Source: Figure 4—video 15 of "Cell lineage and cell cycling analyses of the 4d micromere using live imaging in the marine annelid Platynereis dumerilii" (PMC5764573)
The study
The authors film living embryos of a marine worm by confocal microscopy and follow, cell by cell, the descendants of one early cell, 4d, whose first division gives a left (ML) and a right (MR) mesoblast.

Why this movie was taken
It shows one branch of the ML family tree, 8ML, one of the two daughters of a later ML-line division. The D quadrant was injected at the four-cell stage with mRNAs for HistoneH2A-mCherry (nuclei), mVenus-Cdt1(aa1-147) (cell cycle reporter, nuclear) and EGFP-caax (membranes). All fluorescence appears grey; the uninjected part is dark. Spots were placed by hand on nuclei: blue, ML lineage; orange, the few traced MR cells; pink, putative primordial germ cells; yellow, 8ML lineage. Single 3D panel, lateral view (posterior right, dorsal up in the paper's matching views). Starts about 8 h after fertilization; one stack about every 10 min for 12 h, warmer than the usual 18°C. Clock h:min:s; scale bar 20 µm.

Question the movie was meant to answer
Where are 8ML and its descendants, how many are there, and how do they lie relative to the other traced cells over time?

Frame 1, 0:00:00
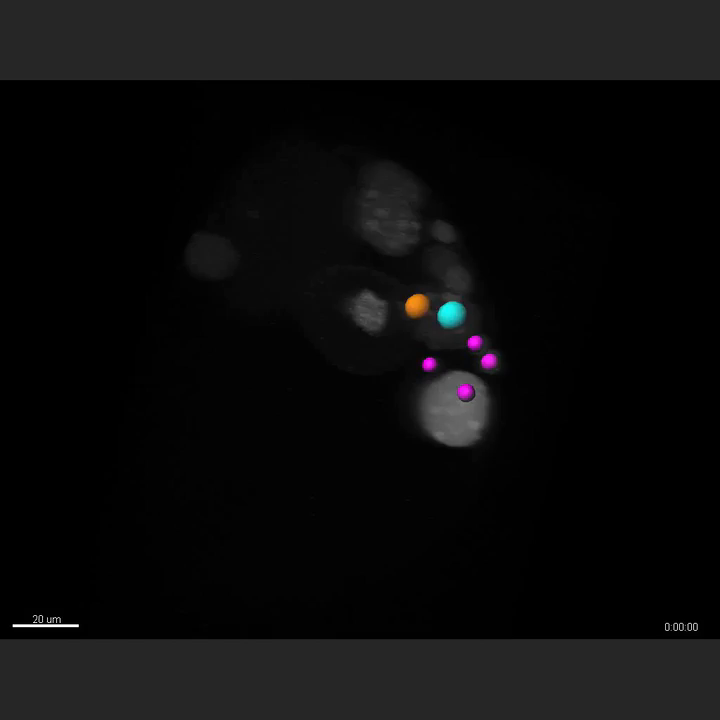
The system is the mesoderm-forming lineage of a spiralian embryo. 4d has already divided into left and right mesoblasts, ML and MR. In *Platynereis*, other work shows that each mesoblast first buds off two small cells, the putative primordial germ cells, at about 6.5 and 7.5 h (PMC3348064), and then divides repeatedly, like a stem cell, to build the mesodermal bands of the trunk. Histone marks chromatin, Cdt1 accumulates and is degraded with the cell cycle, and caax outlines membranes. Because these share one grey channel, brightness alone cannot assign a cycle phase. Hand tracing will show when 8ML arises and where its progeny settle.

The lineage is now at an early stage, with one traced ML cell beside one traced MR cell near the posterior side. Four putative germ cells lie just ventral to the ML cell, as expected if both mesoblasts budded their germ-cell daughters before filming. No 8ML marker is present, so that branch has probably not yet been born.

Several nuclei of other D-quadrant descendants, some much larger, surround the group. The largest and brightest, roughly 20 µm across, probably belongs to a big, yolk-rich cell; the germ-cell marker over it may simply overlap it in projection.

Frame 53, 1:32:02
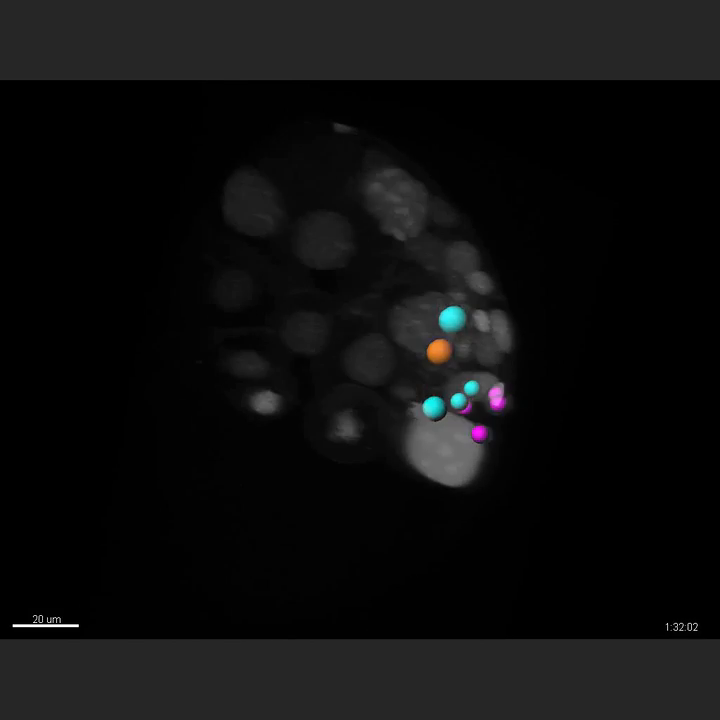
ML is working as a stem-cell-like mesoblast, dividing about every half hour and keeping a large cell dorsally while it leaves daughters ventrally. The single traced ML cell has become four: one new cell was marked by 0:13, a second by 0:42 and a third by 1:10. The first two, given small spots, lie among the germ cells, suggesting strongly unequal divisions; companion movies of this embryo trace them as 3ml and 4ml, separate sub-lineages. The third, given a larger spot, lies beside the big bright nucleus, so that division was probably less unequal. Spot size is only an indirect guide to cell size. After the germ cells were set aside, ML therefore still made two small daughters before turning to larger ones.

The four putative germ cells have not divided, consistent with a slow or arrested cycle. The single MR spot may reflect limited tracing. Surrounding D-quadrant cells are also cleaving, with condensed chromosomes in several nuclei, while the largest nucleus stays undivided. No 8ML marker has appeared, so that branch is probably some divisions away.

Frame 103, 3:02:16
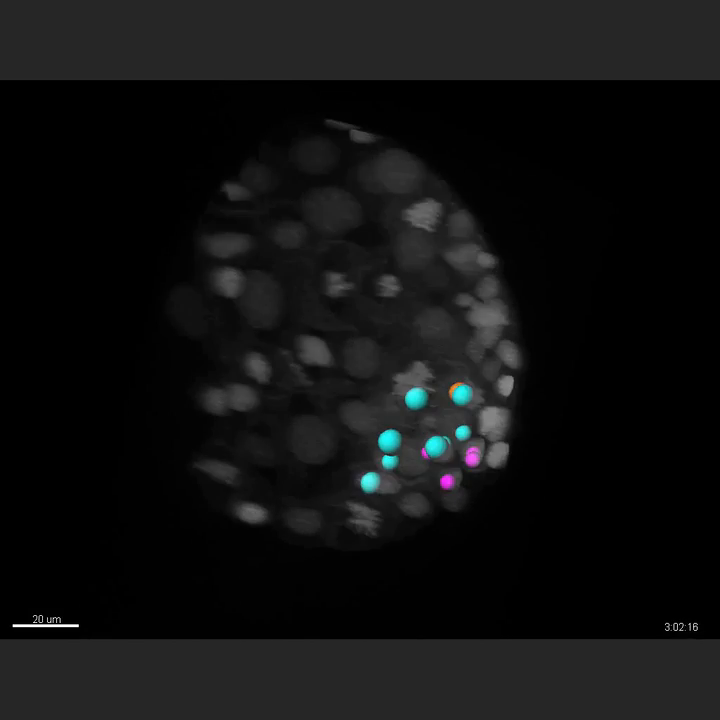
ML continues to produce daughters in series, and its line is starting to look like a mesodermal band. Traced ML cells rise from four to eight: five by 1:50, six by 2:23, seven by 2:41 and eight now. The newer ones carry large spots, unlike the first two buds, so ML has probably moved to less unequal divisions. Together they form an oblique row running anterior and ventral from the posterior side, while the two oldest small daughters, 3ml and 4ml, stay beside the germ cells. A small-spotted cell now sits between two anterior cells, so a daughter may itself have divided unequally, though its parent cannot be read here. On the MR side a second cell is marked by 2:33 but is not traced throughout, so MR is also dividing although its count is unreliable.

The four putative germ cells still have not divided, strengthening the case for slow or arrested cycling. 8ML remains unmarked.

The largest cell enters mitosis at 2:01: its envelope breaks down and signal floods a cell about 35 µm wide around condensed chromosomes. By 2:12 smaller nuclei occupy the area. Its place on the vegetal side of the mesoblasts suits the D-macromere line, but an ectodermal precursor is not excluded. Neighbouring cells keep dividing into smaller ones.

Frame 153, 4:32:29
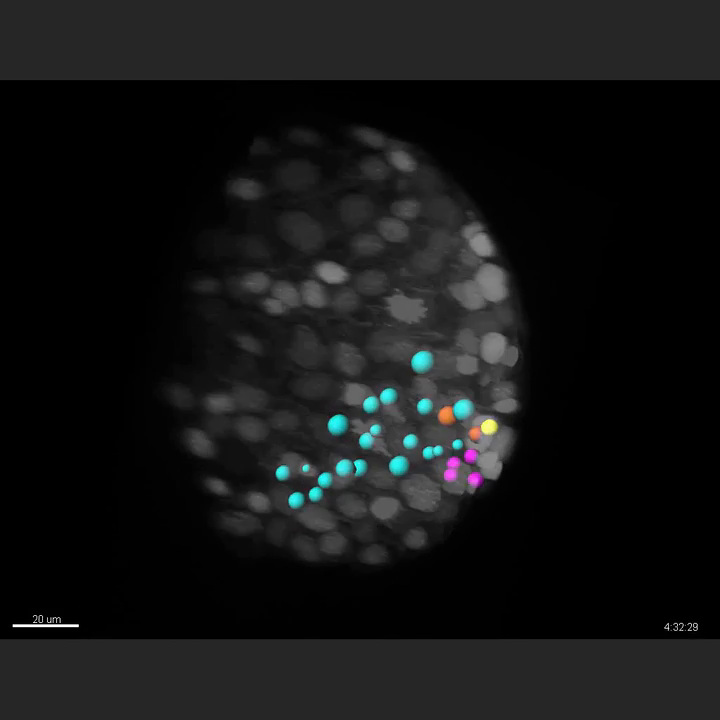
ML ends its series of budding divisions at the posterior end, while its other descendants multiply into a mesodermal band. 8ML is marked at 3:13 as a small-spotted cell posterior to the rest of the line and just dorsal to the four germ cells. Companion movies of this embryo mark a larger-spotted cell, 8ml, from the same moment just dorsal of it. The two are therefore probably sisters, and the names imply that 8ML is what remains of the mesoblast after its last bud. The traced MR cells become two in the same stack, with the smaller beside 8ML, so it may be the mirror-image counterpart. By 4:00 the 8ml line is two cells, but 8ML is still single at 4:32.

The other ML cells rise from eight to about ten by 3:31, fourteen by 4:00 and twenty now. These bursts separated by pauses suggest loosely shared cycle timing, and the gain is too large for budding from ML alone, so daughters must be dividing. Small spots beside larger ones suggest some divide unequally. The band has lengthened in projection from roughly 40 to about 60 µm, anterior and ventral. 8ML's long cycle suggests a reserved posterior precursor, though its fate is not yet visible. The germ cells remain undivided.

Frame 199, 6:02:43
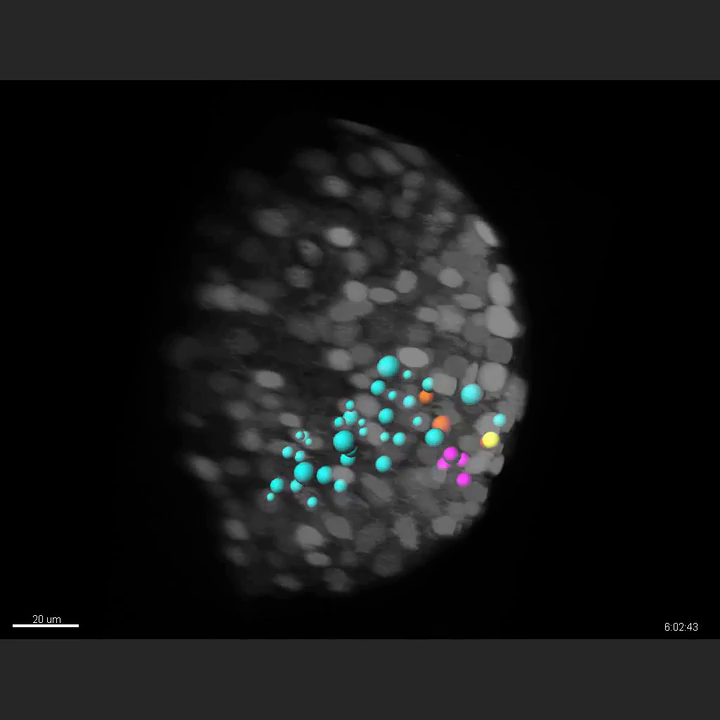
ML's line is filling out its mesodermal band while 8ML stays set aside. Traced ML cells other than 8ML rise from twenty to about thirty-four, fairly steadily: roughly 1.7-fold, against 2.5-fold over the previous interval, so the average cycle is probably lengthening. The band gets no longer in projection. Its single rows become a broader group, with tiny-spotted cells clustered around larger ones, fitting continued unequal divisions.

At the posterior end, the large ML cell beside MR becomes two large-spotted cells by 4:43, a more equal-looking division. A companion movie traces both to 8ml, the probable sister of 8ML. MR's larger cell does the same by 4:51, bringing traced MR cells to three, so the two sides seem to keep nearly matched timing.

8ML remains a single cell almost three hours after it was first marked, beside its MR-side neighbour, while the 8ml line has grown to about six cells. A slow or arrested cycle therefore belongs to 8ML itself and not to the whole posterior region. The small ML cell that appears just dorsal to 8ML by 5:23 also belongs to the 8ml line. The four germ cells are still undivided.

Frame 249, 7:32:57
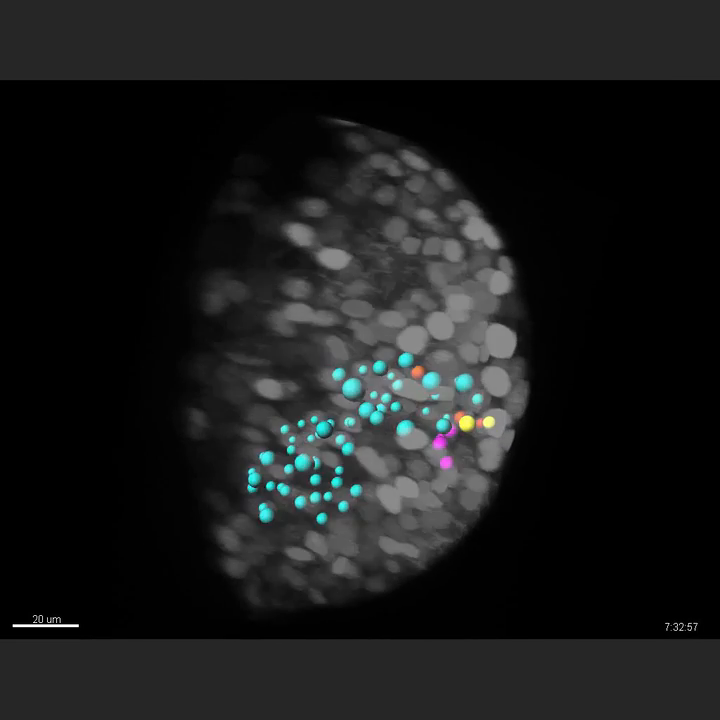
8ML has left its long quiet phase. By 6:42 the single cell has been replaced by two about 15 µm apart, a larger-spotted daughter on the anterior side, just dorsal to the germ cells, and a smaller-spotted one at the posterior edge. They flank the parent's former position, fitting an unequal division roughly along the anterior-posterior axis; the companion posterior view shows that the axis also runs left to right, leaving the posterior daughter nearer the midline. Marked at 3:13, 8ML took about three and a half hours to divide, so its cycle was slow rather than arrested. Its MR-side neighbour becomes two by 6:53, one stack later, strengthening the case that it is the mirror-image counterpart. The four daughters stay clustered, perhaps as a posterior reserve.

The other ML cells rise from about thirty-four to the low or mid-fifties. The anterior-ventral part of the band becomes a broad field of mostly small cells, while larger cells persist posteriorly. One of these is probably replaced by two similar-sized cells by 7:32, so proliferation continues along the band.

The germ cells show no division; only three are clearly visible now, and the companion view confirms that the fourth is hidden by overlap.

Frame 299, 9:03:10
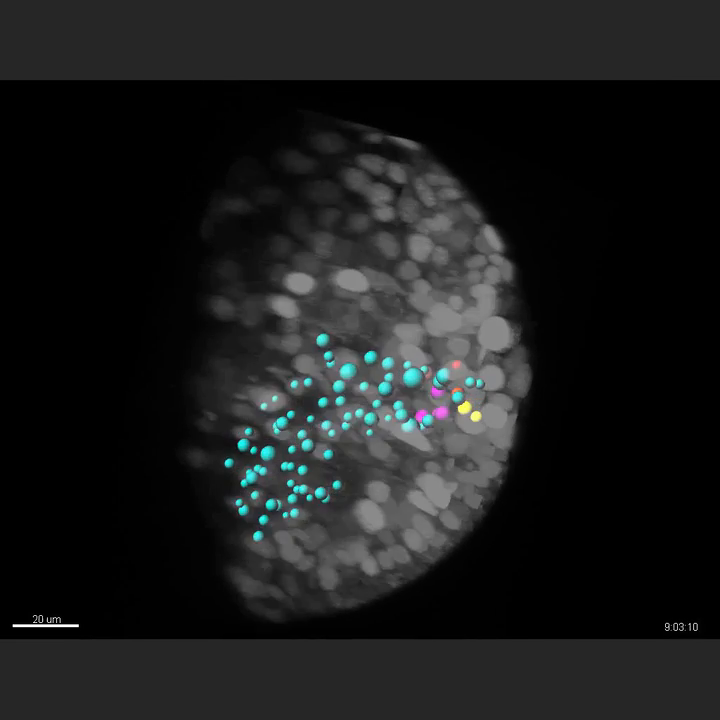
8ML's descendants re-enter a quiet phase while the rest of ML's line keeps expanding. The two 8ML daughters remain two, more than two hours after they appeared, so slow cycling seems to be inherited by this branch. They separate slightly until about 8:12, then close to about 4 µm apart in projection, still at the posterior end. The front daughter's spot shrinks until the two look similar, so the earlier inference of an unequal division is less secure.

The other ML cells rise to the mid or high seventies, about 1.4-fold, a further slowing of average proliferation. The count is a minimum, because some cells of the oldest sub-lineages drop out of the tracing in this period. Small cells fill the gap between the posterior group and the anterior-ventral field, and some extend anteriorly and dorsally, making one continuous, broader band. On the MR side, the two dorsal cells become three by about 8:02, while the pair matching 8ML's daughters, like them, stays at two.

The germ cells stay undivided, with all four separately visible at 7:51 and overlap hiding one at most other times. They shift from ventral of 8ML's daughters to anterior of them, probably carried by tissue rearrangement, though embryo rotation could contribute.

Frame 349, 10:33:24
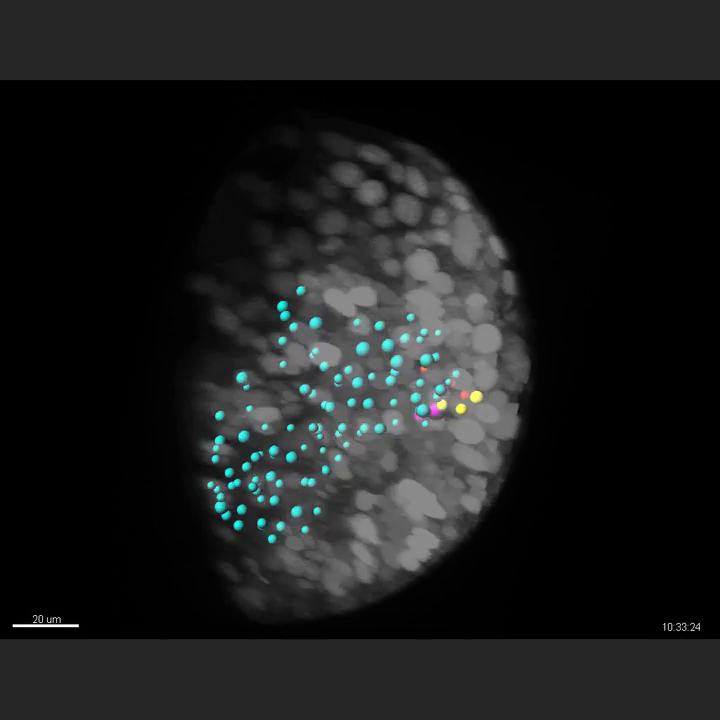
The 8ML branch ends its second quiet phase: two cells become three by 9:21. The new pair lies where the anterior daughter had been, one dorsal to the other, so that daughter most likely divided while its posterior sister did not. Its cycle lasted roughly 2.7 h, and its sister has apparently gone nearly 4 h without dividing. Slow cycling therefore persists in the branch, but the sisters are no longer synchronous. The three cells then realign into a short anterior-posterior row, about 10 µm long, with the front cell against the germ cells and an MR cell beside the rear ones. In the companion posterior view, the outer cell of the matching MR pair becomes two by 9:43 while the inner one stays single, so the asynchrony is mirrored on the right.

Four germ cells are again separately visible at 9:10; they still show no division.

Other ML cells rise to nearly one hundred, about 1.3-fold, another slowing, with most of the rise complete by 9:50. The largest-spotted cells give way to smaller ones. The band broadens dorsally by some 15 µm at its anterior-dorsal edge, probably through spreading or migration, though embryo rotation could contribute.

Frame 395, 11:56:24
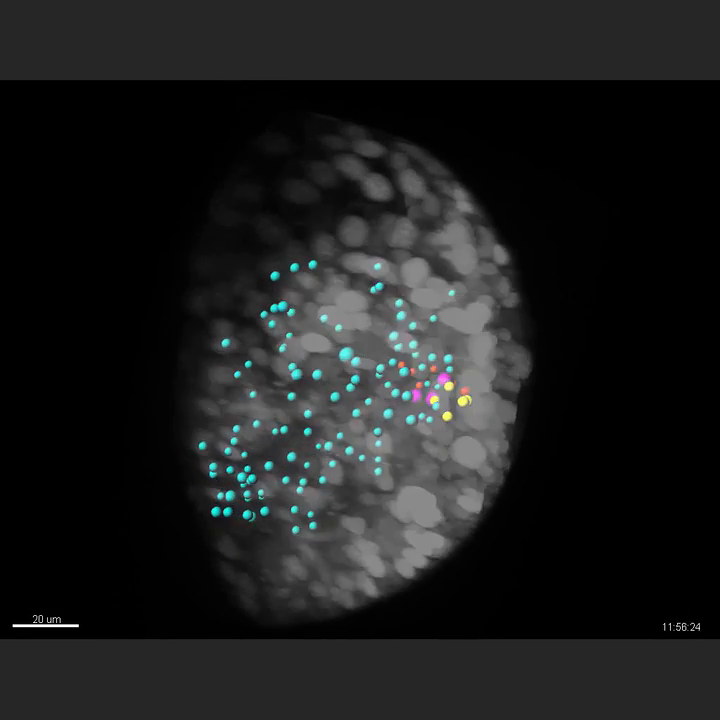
The 8ML branch multiplies again: three cells persist until 11:20, become four by 11:31 and five by 11:42. Parents cannot be read from this projection alone, but the companion posterior view helps. There the cells at 11:31 fit a division of one front, outer cell, after about 2 h, and the extra cell at 11:42 appears near the midline, where the rear daughter born by 6:42 lay, so that cell probably divided at last after nearly 5 h. The matching MR group also goes from three to four at 11:31, so the two sides still divide almost together.

In roughly 8.5 h 8ML has made only five cells, whereas 8ml, its probable sister, has given about thirty. The five stay clustered posteriorly among the germ cells. That restraint fits a reserve, perhaps for the posterior growth zone, but this movie does not reach its fate.

ML's other descendants number only slightly above one hundred, so net proliferation seems to near a plateau, although cells lost from tracing could exaggerate it. They spread instead, with the dorsal edge advancing about 8 µm and mid-band cells extending ventrally. Spreading in both directions argues against rotation alone.

The germ cells are undivided but looser, one shifting dorsally, and only three show clearly; the companion view still has four.

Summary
The mesoblast ML behaves like a stem cell, and its descendants divide at very different rates. By 1:10 the single traced ML cell had produced three daughters about half an hour apart, the first two apparently through strongly unequal divisions. By 3:02 there were eight cells, most in an oblique row running anterior and ventral, with the two oldest small daughters still beside the germ cells. The daughters then divided too: apart from 8ML, traced ML cells reached twenty by 4:32, about thirty-four by 6:02, the mid or high seventies by 9:03 and slightly over one hundred by 11:56. Each interval after 4:32 brought a smaller fold increase, partly perhaps because some cells left the tracing, while the band broadened and then spread dorsally and ventrally.

8ML took a slower course. It was marked at 3:13 at the posterior end, together with a larger-spotted cell, 8ml, that is probably its sister. 8ML became two cells by 6:42, three by 9:21, four by 11:31 and five by 11:42, while 8ml gave about thirty. The putative germ cells never visibly divided and stayed close to this branch; in labelling studies they also fail to divide through larval life (PMC3348064). The line thus combines rapid tissue building with a small, slowly dividing posterior group. In *Platynereis*, other work places the mesodermal growth zone just posterior to the germ cells from the pre-trochophore stage (PMC3348064), but this movie ends before any fate appears.

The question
The movie answers this clearly for number and general position, but only partly for exact lineage and depth. 8ML is one posterior cell, just dorsal to the germ cells (6:02:43). Its two daughters remain posterior, with germ cells anterior to them (9:03:10). Three cells are present by 9:21, four by 11:31 and five by 11:42; at the end they cluster among the germ cells, with an MR cell close by (11:56:24). The rest of the ML line extends anteriorly, although many 8ml cells lie near or dorsal to the branch. The companion posterior view adds what this projection cannot: 8ML's descendants lie mostly to the left of and among the four germ cells, and the matching MR cells lie on the right. Its cell positions suggest that a front cell and then the rear cell divided last, but this is probable rather than certain.

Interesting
1. 8ML's first cycle lasts about three and a half hours, its daughters then divide out of step, and its probable sister 8ml makes roughly six times as many cells. Slow cycling may be specified as the two separate at 3:13. The slowness is well supported, its cause is not. Separate Cdt1 and histone channels would show which phase lengthens; ablating 8ML's neighbours would test for external control.

2. A neighbouring MR cell appears in the same stack as 8ML and then matches it: two cells by 6:53, three by 9:43 and four by 11:31 in the posterior view, each within about 20 minutes of the left side. The sides may share an inherited timer or signal to each other. Confidence in the match is fairly good, but it rests on few traced cells in one embryo. Full bilateral tracing, then ablation of MR, would distinguish these.

3. The germ cells move from ventral of the 8ML branch to anterior of it, then loosen among its cells. Later larvae also have germ cells just anterior to the growth zone (PMC3348064), so the shift may begin that arrangement. Mesoderm may carry them, or they may migrate actively; confidence is low because rotation and overlap contribute. Registering embryos to fixed landmarks, imaging germ-cell protrusions and ablating 8ML would test this.

